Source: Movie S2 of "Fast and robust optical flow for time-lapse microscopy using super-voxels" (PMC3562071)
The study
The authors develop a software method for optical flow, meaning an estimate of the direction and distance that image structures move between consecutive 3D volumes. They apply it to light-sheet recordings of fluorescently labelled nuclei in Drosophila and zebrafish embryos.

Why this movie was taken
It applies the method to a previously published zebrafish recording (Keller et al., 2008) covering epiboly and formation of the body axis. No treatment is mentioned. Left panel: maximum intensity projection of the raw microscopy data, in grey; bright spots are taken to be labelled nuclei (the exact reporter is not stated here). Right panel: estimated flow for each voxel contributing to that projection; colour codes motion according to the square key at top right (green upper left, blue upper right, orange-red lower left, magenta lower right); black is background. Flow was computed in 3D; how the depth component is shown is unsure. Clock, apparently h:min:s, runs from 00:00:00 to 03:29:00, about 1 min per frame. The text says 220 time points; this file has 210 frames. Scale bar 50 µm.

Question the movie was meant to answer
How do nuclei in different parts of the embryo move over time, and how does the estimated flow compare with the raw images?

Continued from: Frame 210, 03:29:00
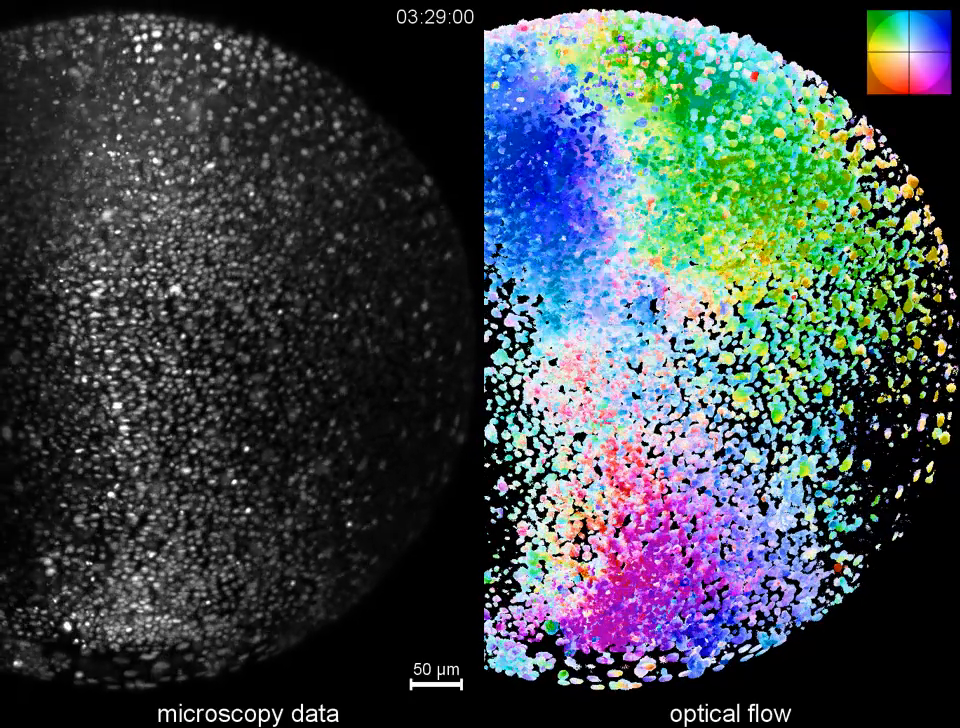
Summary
Epiboly and convergence-extension reshape this zebrafish gastrula together. In zebrafish generally, the yolk syncytial layer helps pull the blastoderm vegetally, while deep cells intercalate and migrate dorsally to build the axis. At 0:00 the blastoderm already reaches slightly beyond the equator. Its deep-cell margin then advances about 1.3-1.7 µm/min in projection until about 2:28 and slows to roughly 0.6 µm/min by 3:22. Allowing for curvature, it holds about 1.3-2 µm/min throughout, so most of the slowing is foreshortening. It covers about 255 µm in projection. Deep cells keep pace with the probable yolk syncytial nuclei at first, gain on them from about 0:50 and nearly close the bare gap by 1:39. A belt of about 30-35 µm of these nuclei remains uncovered at 3:29.

Nuclei on both flanks already approach a common meridian, probably dorsal, in the first 25 minutes, and convergence strengthens after about 2:00, reaching the margin on both sides and lasting to the end. Along the meridian, a nearly still zone on the animal side spreads toward the margin after about 2:10, while marginal cells keep moving vegetally, so the tissue lengthens. Toward the animal pole deep cells thin out and sparse, larger, almost motionless nuclei remain. No distinct notochord or somites appear.

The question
Partly answered. Along the central margin the flow agrees with nuclei followed in the raw images (0:00-3:22): both move vegetally. On the animal-side flanks both show inward motion, but the flow exaggerates its animalward part.

Agreement fails elsewhere. Early on, far-flank nuclei near the equator slide mainly vegetally but are assigned sideways motion (0:25). At 0:25 and 0:49 the most vegetal nuclei are assigned directions opposing their displacement. From about 2:40, tissue on the far side of the margin is assigned slow outward motion while its nuclei move inward. Embryo-wide swings in the flow at 0:53-1:00 and around 2:19 have little counterpart in the nuclei, so they are probably estimation effects, not drift. The projection merges epiblast and hypoblast and hides depth motion, so this comparison tests only projected movement.

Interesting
First, deep cells overtake the probable yolk syncytial nuclei. Along the curved surface the margin travels roughly 330 µm and those nuclei about 250 µm, so foreshortening alone does not explain it. Marginal cells may add their own migration and intercalation to yolk-driven pulling. I am fairly sure of the relative movement, less of its size near the limb, and unsure of cause. Separate yolk-layer and deep-cell labels, tracked in 3D, with local actomyosin disruption, would test this.

Second, many larger animal-side nuclei stay almost still while smaller neighbours converge at 0.4-0.6 µm/min, notably around 1:39 and 2:55. They may be enveloping-layer cells beneath which deep cells slide. My confidence is moderate; a keratin reporter and depth-resolved tracking would settle it.

Third, the turning point between animalward and vegetalward motion moves well over 100 µm toward the margin between about 2:00 and 3:22, faster than the margin itself advances. Convergence and extension in other zebrafish gastrulae also pivot about a stationary point [PMC7250581], so this may mark tissue passing from epiboly to axis extension. Confidence is moderate, since layers are merged. Drift-corrected 3D tracking with a dorsal marker, and embryos with impaired planar cell polarity signalling, could test it.

